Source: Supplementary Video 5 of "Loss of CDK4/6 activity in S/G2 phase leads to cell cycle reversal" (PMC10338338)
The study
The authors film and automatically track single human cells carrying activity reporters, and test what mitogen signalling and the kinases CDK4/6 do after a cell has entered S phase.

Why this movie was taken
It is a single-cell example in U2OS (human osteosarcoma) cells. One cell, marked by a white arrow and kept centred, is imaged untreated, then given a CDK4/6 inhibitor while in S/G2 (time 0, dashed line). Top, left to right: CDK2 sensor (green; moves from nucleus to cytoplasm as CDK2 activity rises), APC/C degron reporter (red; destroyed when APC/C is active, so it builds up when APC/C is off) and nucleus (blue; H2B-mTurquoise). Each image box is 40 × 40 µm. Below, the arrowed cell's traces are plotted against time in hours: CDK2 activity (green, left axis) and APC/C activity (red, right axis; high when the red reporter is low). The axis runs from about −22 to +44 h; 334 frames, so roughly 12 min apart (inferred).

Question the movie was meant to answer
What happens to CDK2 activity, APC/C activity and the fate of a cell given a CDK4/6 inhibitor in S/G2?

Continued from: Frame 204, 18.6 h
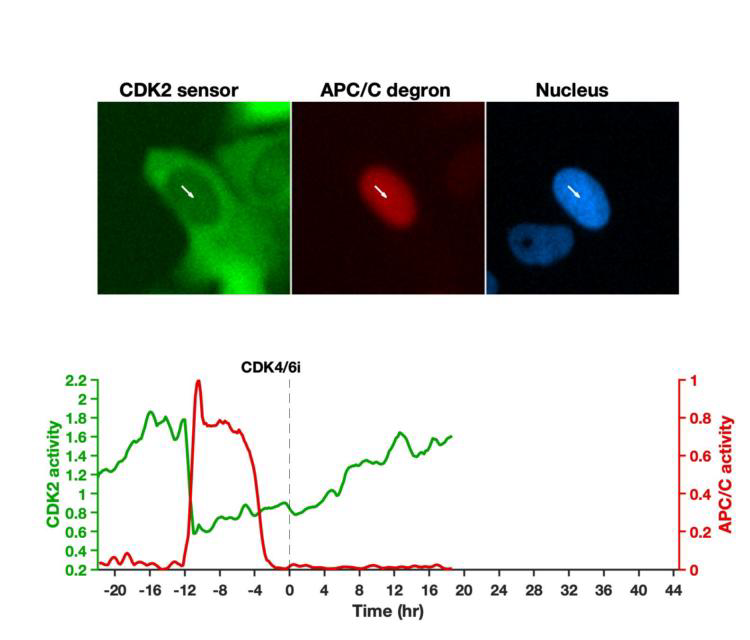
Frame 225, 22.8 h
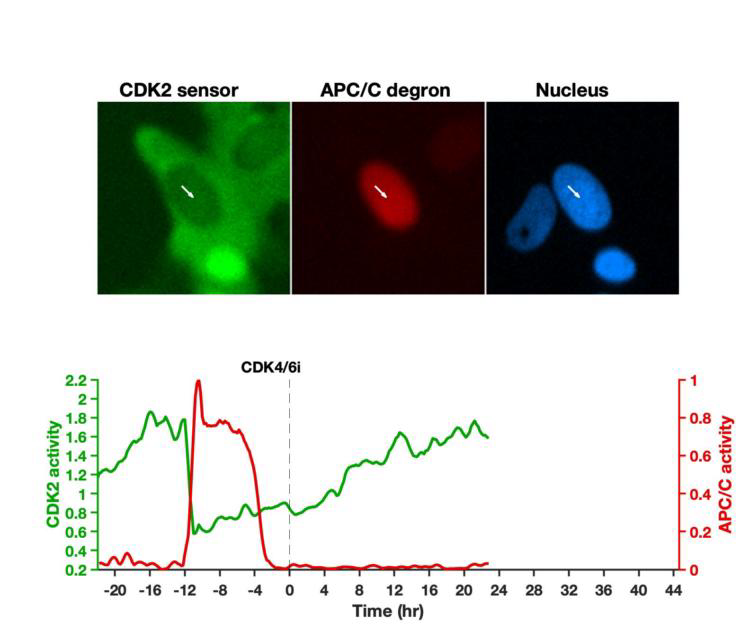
The arrowed cell nearly reaches its mother's pre-mitotic CDK2 activity without CDK4/6 activity, yet remains in S/G2. Its activity rises in steps from about 1.6 to 1.77 near 21 h, then slips to about 1.59, no larger a swing than before. The sensor stays excluded from a smooth, uncondensed nucleus, so the fall is not envelope breakdown. Degron remains bright and APC/C activity only touches about 0.03, so Cdh1 has not returned. High CDK2 activity alone has not triggered mitosis; cyclin B-CDK1 may still be held back by slow cyclin B build-up or checkpoint inhibition.

A cell just below does divide under drug, and it is likely to be the probable sister. Her degron-positive nucleus was last seen at this border at 18.2 h, and her bright sensor stayed there until a cell rounded up in the same place. Degron spreads outward at 20.8 h, fills a rounded cell beyond its H2B at 21.4 h, and is gone by 21.8 h, when one compact chromatin mass is visible. APC/C therefore still drives mitotic exit after 21 h of inhibition. If this is she, two daughters born together and losing APC/C activity almost together have met the drug with opposite results so far, and the one with the earlier CDK2 rise divided.

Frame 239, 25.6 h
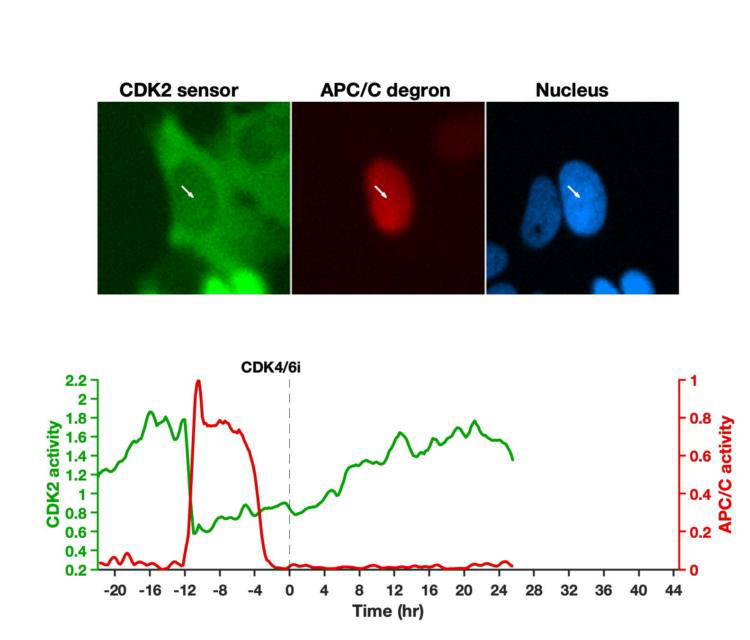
The arrowed cell is losing CDK2 activity while still in S/G2, with APC/C off and no sign of mitosis. Its activity holds near 1.56 until about 24.2 h, then falls with increasing steepness to about 1.36, the lowest since about 11 h. Sensor is less clearly excluded from its nucleus, consistent with net import as phosphorylation falls. The total drop of about 0.4 since 21 h exceeds this daughter's earlier swings.

The nucleus remains oval with smooth H2B and nuclear degron, so envelope breakdown has not caused the fall. APC/C activity stays below about 0.05, so Cdh1-driven cyclin A destruction is an unlikely trigger. Probably cyclin A lost to turnover is no longer being replaced. In other work, CDK4/6 keeps cyclin A2 transcribed in S/G2 by inactivating the Rb relatives p107 and p130, so CDK2 cannot sustain it alone (PMC10692125); p21 induced by DNA damage could lower CDK2 activity too. This weakens the self-sustaining view, but recovery remains possible.

The recently divided neighbour now shows two degron-negative daughter nuclei, confirming its division under drug.

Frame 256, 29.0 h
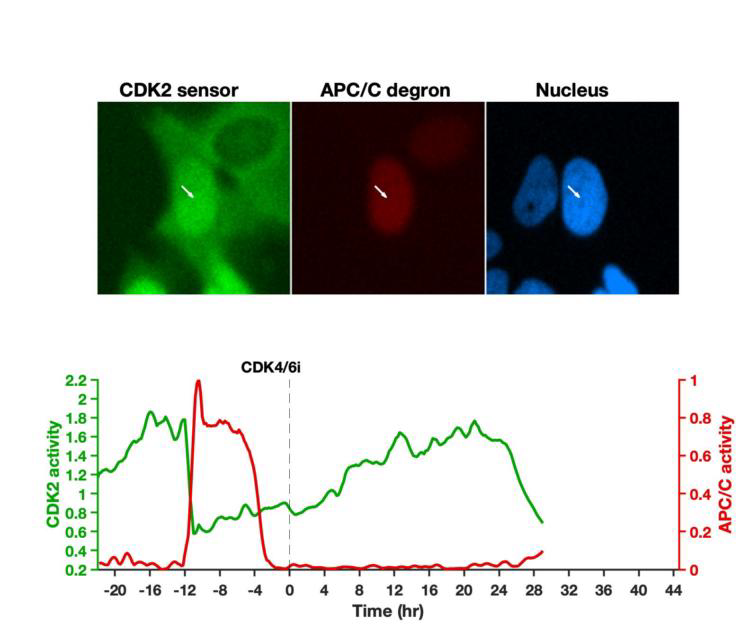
The arrowed cell is abandoning its route to mitosis: CDK2 activity collapses in an intact S/G2 nucleus and APC/C begins to reactivate. CDK2 activity drops from about 1.36 to 1.0 by 27.2 h, then a little more slowly to about 0.7, below its level at drug addition. Sensor evens out across the cell, then concentrates in the nucleus by 28.4-29.0 h, showing net import of dephosphorylated sensor. Throughout, H2B stays smooth and oval, so neither envelope breakdown nor mitosis explains this fall, unlike the mother's.

Nuclear degron dims from about 26 h, losing nearly half its brightness by 29.0 h, as APC/C activity creeps to about 0.09. That value alone is close to earlier noise, but the nearby cell without H2B signal keeps sensor exclusion and gains faint degron, so the dimming is specific to the arrowed cell.

CDK2 activity fell first, so Cdh1 is probably being released as CDK2 phosphorylation and EMI1 wane. Cdh1 could then destroy remaining cyclin A, making reversal harder. Failing cyclin A synthesis fits best, though p21 induced by DNA damage could also produce this.

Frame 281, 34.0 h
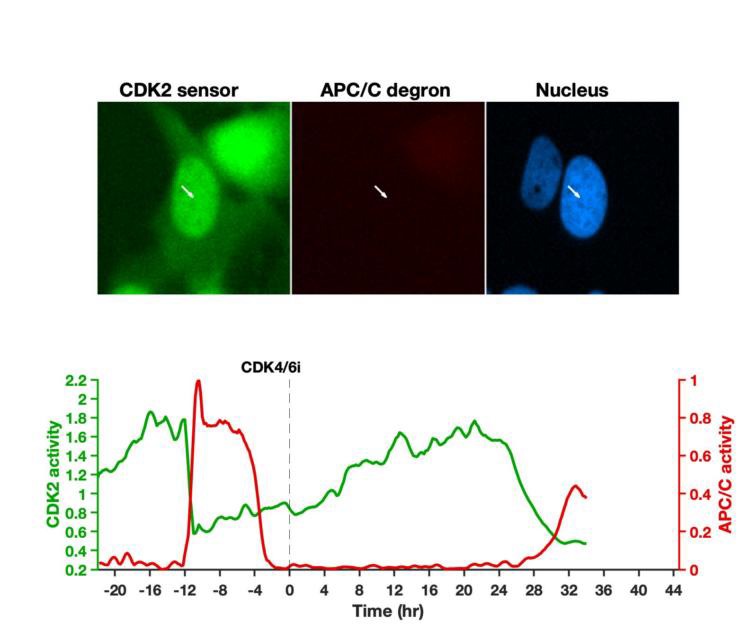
The arrowed cell has left S/G2 without dividing: APC/C has reactivated in a single, intact nucleus and CDK2 activity has bottomed out. CDK2 activity falls from 0.7 to about 0.47 by 31.5 h, below its post-mitotic G1 level, then stays near 0.5 with sensor concentrated in the nucleus. APC/C activity accelerates from 0.09 to about 0.44 near 32.8 h, and degron disappears by about 32 h. H2B stays smooth throughout, so mitosis was skipped.

This degron loss takes hours, unlike the mother's abrupt anaphase loss, which fits gradual Cdh1 release as CDK2 and EMI1 wane. Cdh1 probably now clears cyclins A and B, locking the exit. APC/C activity's late dip to 0.38 brings no degron back, so it is not re-inactivation. The cell is probably G0-like with replicated DNA, though DNA content is not measured.

The neighbour without H2B signal rounds up by 34.0 h with degron spread through it, probably entering mitosis, so the drug does not block every cell.

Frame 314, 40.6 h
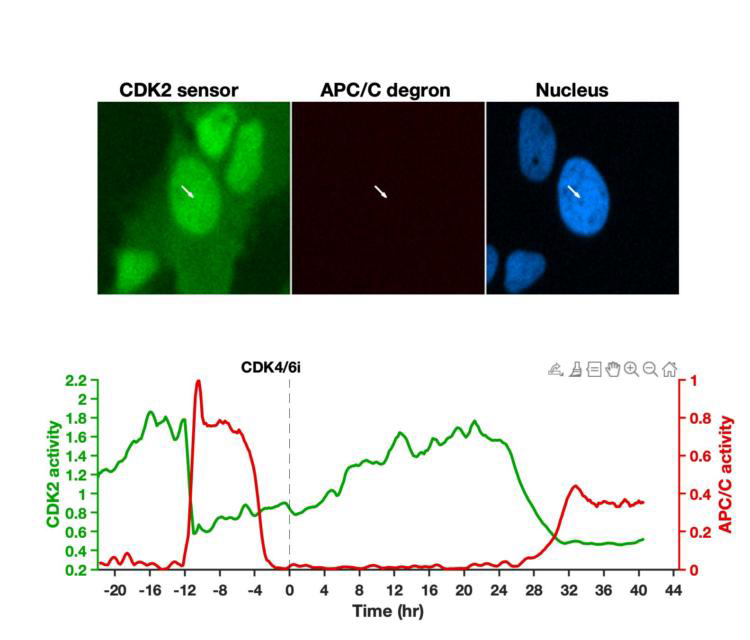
The arrowed cell settles into a stable, G0-like exit with one intact nucleus. CDK2 activity stays near 0.46-0.5, ending about 0.52, a rise too small to call re-entry. Sensor remains concentrated in the nucleus and degron undetectable, so Cdh1 is probably still clearing cyclins. APC/C activity levels off near 0.35, below its G1 value of 0.75, but the background in the degron channel has risen since G1 while no nuclear degron stands out above it, so this probably does not mean weaker APC/C.

The neighbour without H2B signal completes mitosis: its degron disappears between 34.4 and 34.6 h, when two rounded daughters are already apart, and two sensor-bright nuclei are visible by about 36 h. Its daughters also look low in CDK2 activity and lack degron, as expected if CDK4/6 inhibition blocks recommitment from G1.

Both fates thus end with low CDK2 activity, but only the neighbour divided first. This suggests a race between reaching mitosis and losing CDK2 activity, which the arrowed cell lost. Its nucleus is now almost three times its area in early G1, more than its mother's ever grew, so it has overgrown without dividing; replicated DNA is likely but not proven.

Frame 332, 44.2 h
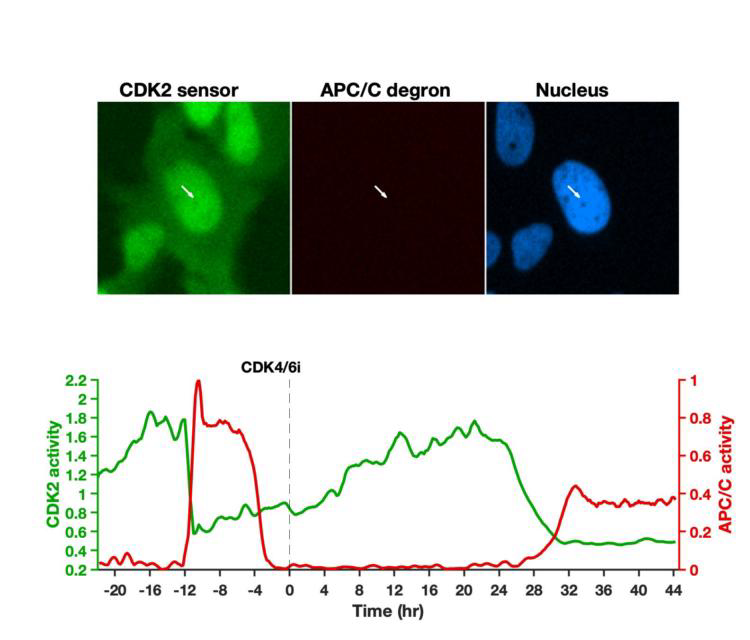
The arrowed cell stays out of the cycle to the end of the movie, still undivided and with one smooth, uncondensed nucleus. The slight rise to 0.52 in CDK2 activity fades to about 0.49 by 44 h, confirming that it was not re-entry. Sensor remains concentrated in the nucleus, degron stays absent and APC/C activity holds near 0.35-0.38. The low-CDK2 state has now lasted about 12 h, which fits a locked state in which Rb-family proteins repress E2F targets and Cdh1 clears any cyclin made. Neighbours that carry sensor also keep it nuclear and lack degron. The dim-H2B daughter of the cell that divided at 5-6 h carries no readable sensor, but has stayed degron-negative for nearly 40 h, as expected of a cell born into drug and held in G1.

In the arrowed cell, APC/C inactivation and high CDK2 activity did not guarantee mitosis. CDK2 activity persisted under CDK4/6 inhibition for about a day, then fell before APC/C reactivated, so the commitment was temporary. The likely cause is slow loss of cyclin A, but the movie measures neither Rb-family proteins nor cyclin A, and DNA damage remains possible. Without drug washout, it cannot show whether the exit is permanent.

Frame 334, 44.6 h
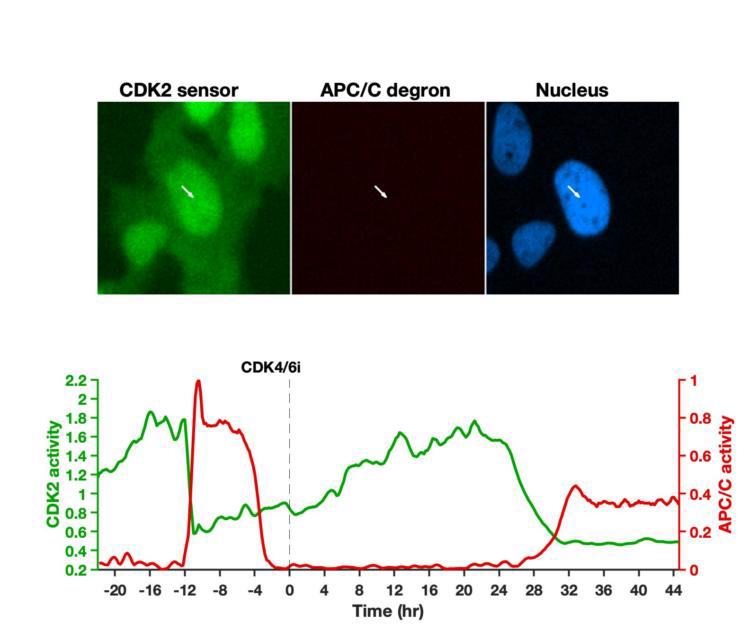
The arrowed cell does not visibly change in these last 24 minutes and finishes the movie in its G0-like state, undivided. CDK2 activity stays flat near 0.49, with sensor still concentrated in a single smooth nucleus. APC/C activity eases from about 0.38 to 0.35, but no degron appears, so this is the same small flicker seen since about 35 h and not Cdh1 being switched off again.

CDK2 activity has now been low for about 13 h with no upturn, longer than this cell's whole G1 before drug, when CDK2 activity was already climbing within about 3 h of mitosis. That contrast fits continued CDK4/6 inhibition leaving Rb-family proteins free to repress E2F targets, probably with Cdh1 clearing any cyclin A that is made. The neighbours that carry sensor hold it in their nuclei, and none of the neighbours shows degron, so there is no sign of re-entry in them either.

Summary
In these U2OS cells, CDK4/6 starts Rb phosphorylation. E2F-driven cyclins then activate CDK2, while EMI1 and CDK2 hold APC/C-Cdh1 off; this is known from other work. Untreated, the mother cell shows the normal course: CDK2 activity reaches about 1.85, the envelope breaks down near -11.4 h, and APC/C destroys degron as the chromosomes separate by -10.8 h. Her daughter spends about 7 h in G1, then switches APC/C off between about -4.4 and -1 h.

The inhibitor arrives with the daughter probably in early S, her CDK2 activity only about 0.86. A brief dip at addition is probably a handling effect, since a vehicle-treated MCF-10A cell in a companion movie dips too. Her activity then climbs to about 1.77 near 21 h, with APC/C off, while her nucleus outgrows her mother's. She does not enter mitosis. CDK2 activity falls steeply from about 24 h, degron dims from about 26 h, and APC/C activity reaches 0.44 near 32.8 h. From about 32 h to 44.6 h she remains a single-nucleus, low-CDK2, G0-like cell. Failing cyclin A synthesis is the likely cause, but was not measured here; other work traces it to p107/p130 repression once CDK4/6 is inhibited (PMC10692125).

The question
The arrowed cell, given the inhibitor after APC/C inactivation, keeps and even raises CDK2 activity for about a day, then loses it, reactivates APC/C and leaves the cycle without dividing. The movie answers this clearly for this cell: 5.4 h shows CDK2 rising under drug, 25.6 h its decline with degron and nucleus intact, 29.0-34.0 h the collapse and degron loss, and 44.6 h one undivided nucleus.

It answers only partly in general. Neighbours divided under drug at about 5-6, 21-22 and 34.6 h, so outcome varies; the second is likely to be the arrowed cell's probable sister. In companion MCF-10A movies a vehicle-treated cell keeps cycling, one CDK4/6-inhibited cell divides and another exits with the same order of CDK2 loss before APC/C reactivation. No matched untreated U2OS daughter is shown, and Rb and DNA damage were not measured, so causation and permanence stay open.

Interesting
1. The arrowed cell's CDK2 activity falls before APC/C reactivates. CDK2 loss may release Cdh1, rather than the reverse. The order is fairly secure here, the cause is not. Depleting Cdh1 should leave the first fall intact but weaken the later one; staining for phospho-Rb, cyclin A and p21 would separate failing synthesis from damage.

2. The cell holds CDK2 activity above about 1.4 for roughly 14 h without mitosis, whereas its mother entered mitosis about 7 h after passing 1.5. The probable sister, who switched APC/C off almost in step but excluded sensor from her nucleus sooner and more strongly, appears to divide at 21-22 h. This fits a race between reaching mitosis and losing CDK2 activity (PMC10692125). I am moderately sure of the delay and of the sister's identity, and unsure why they differ. Live cyclin B1 and PCNA reporters in tracked sister pairs, or WEE1 inhibition, could test this.

3. The cell ends with a nucleus almost three times its early-G1 area and well beyond its mother's, so it overgrew during and after its long S/G2. It probably holds replicated DNA, but H2B reporter can accumulate without replication, so this is a guess. If it re-entered S phase it could become tetraploid. DNA content measurement, then drug washout with EdU and tracking, would test it.

